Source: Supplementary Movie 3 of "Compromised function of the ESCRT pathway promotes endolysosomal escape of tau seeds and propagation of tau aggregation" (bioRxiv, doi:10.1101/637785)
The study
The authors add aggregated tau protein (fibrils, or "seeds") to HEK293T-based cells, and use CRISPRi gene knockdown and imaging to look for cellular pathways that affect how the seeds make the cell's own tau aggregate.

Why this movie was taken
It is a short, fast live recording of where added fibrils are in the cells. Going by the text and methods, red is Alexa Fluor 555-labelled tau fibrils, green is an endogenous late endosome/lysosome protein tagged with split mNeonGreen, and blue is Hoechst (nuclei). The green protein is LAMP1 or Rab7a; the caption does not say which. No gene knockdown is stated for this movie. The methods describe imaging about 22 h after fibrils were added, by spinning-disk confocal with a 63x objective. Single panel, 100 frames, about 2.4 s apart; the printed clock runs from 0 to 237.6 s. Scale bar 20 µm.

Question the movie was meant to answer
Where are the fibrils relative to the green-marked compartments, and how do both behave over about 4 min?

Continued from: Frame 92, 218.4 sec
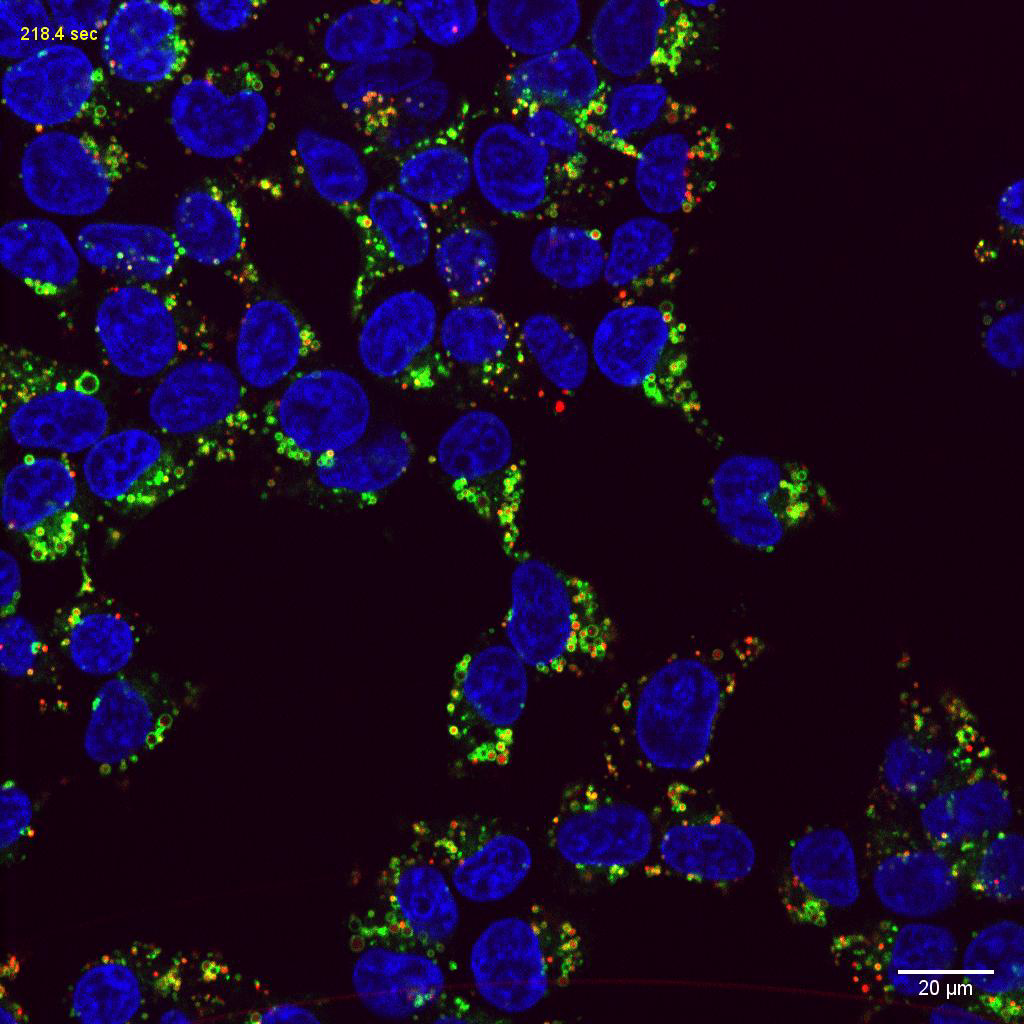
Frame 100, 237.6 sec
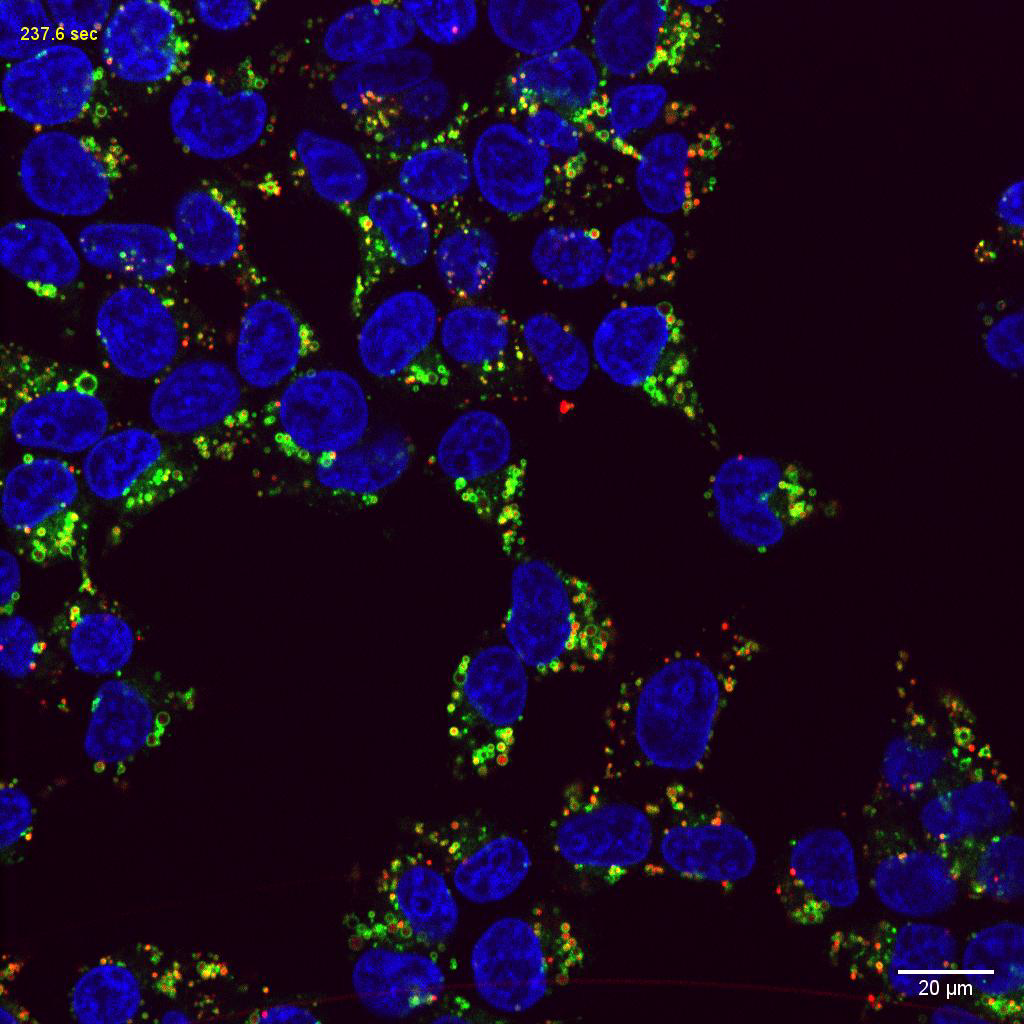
The cells end the recording still reshuffling fibril carriers locally, with the overall fibril distribution unchanged. Under the round nucleus at the central gap, the row of marked vesicles bunches by about 226 s and draws out again into a thinner row by the end. The bridging group loosens and regathers within these 19 s, and puncta in the large cell's extension spread further, with one bright, marker-poor punctum visible there. Opposing motor runs and crowding remain the likeliest cause, with some contribution from focus.

At the nucleus of the cell with the tapering process, the nearly fibril-free ring becomes crisp at about 3 µm and stays pressed against the smaller, fibril-filled ring for the whole interval. The lumens keep their different contents, so contact here brings no visible fusion or mixing.

The extra punctum beside the clump at the gap edge fades, while a marker-bearing punctum settles against the clump's other side and gives it a new outline; the clump itself shifts about 1 µm.

Over four minutes, most fibril signal stays in or beside late endosomes/lysosomes, and the 4-5 µm ring survives intact. I see no bulk escape, but rare or dim seeds reaching cytosolic tau would be missed, and overlap alone cannot show whether these compartments degrade fibrils or leak them.

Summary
These HEK293T-derived cells hold most visible tau fibrils in or beside late endosomes/lysosomes. In other work, heparan sulfate proteoglycans mediate fibril uptake [PMC13671035]; to template cytosolic tau, fibrils must cross a membrane, for instance from damaged endosomes [PMC5818177]. Throughout, the marker outlined vesicles with uneven loading, some with fibril signal inside and others apparently empty. Larger compartments stayed perinuclear, including an intact, fibril-free 4-5 µm ring, but some slid past one another around 187-218 s, bunched by 226 s and drew out again by the end. From about 218 s, a nearly fibril-free 3 µm ring stayed pressed against a fibril-filled one without visible mixing. Small carriers repeatedly clustered and spread over a few micrometres: in the large cell's extension, puncta were scattered at 125 s, grouped by 156 s, strung out by 187 s, split into tip and nuclear groups by 218 s and spread further at the end. Opposing dynein and kinesin runs probably drive this, with focus changes contributing. A bright fibril clump at a gap edge stepped 2-2.5 µm toward a nucleus at 103-110 s, briefly left focus, and settled back only by about 175 s. Marker-bearing puncta touched it repeatedly, so it may lie in or on a thin cell margin rather than free outside.

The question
The movie answers this largely for location. From 0 to 237.6 s, about 93-94% of detectable fibril puncta have marker within 0.6 µm, against 27-28% expected from chance overlap; a small minority lack it. The 0, 62.4, 124.8, 187.2 and 237.6 s frames all show this. Proximity does not prove that each punctum is in a lumen. Behaviour is also clear at population level: large compartments remain perinuclear, small fibril carriers shuffle locally, and neither total punctate fibril signal nor diffuse cytoplasmic signal changes measurably. Individual small vesicles cannot be tracked reliably in one focal plane. The movie cannot distinguish LAMP1 from Rab7a, nor show whether compartments degrade, retain or leak fibrils; rare escaped seeds could be too dim to see.

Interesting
First, the isolated cell's indented nucleus moves about 3.4 µm toward its late endosome/lysosome cluster between 0 and 237.6 s, while the cluster moves only about 1 µm the same way; the cleft deepens slightly, from about 2.5 to 2.9-3.1 µm. Centrosome-linked pulling or cell migration could do this. I am sure of the displacement, unsure of the cause. Image the centrosome, microtubules and cell outline in 3D, with dynein inhibition.

Second, cells differ in how they hold fibrils: in the large cell only about 45-60% of fibril puncta lie with strong marker signal, against about 80% elsewhere, and many sit in its periphery, whereas neighbours have dense, marker-rich perinuclear clusters. This could reflect differences in endosome maturation or marker expression. The difference is clear, its meaning uncertain. Co-image early endosomes, Rab7a and LAMP1 with pulse-chased fibrils.

Third, marked vesicles line a tapering process pointing toward that isolated cell, most closely at 62.4-124.8 s. This might be a retraction fibre or a contact permitting tau transfer; I see no transfer and have low confidence in it. Label membranes and actin, and co-culture fibril-loaded with differently labelled, unloaded cells.

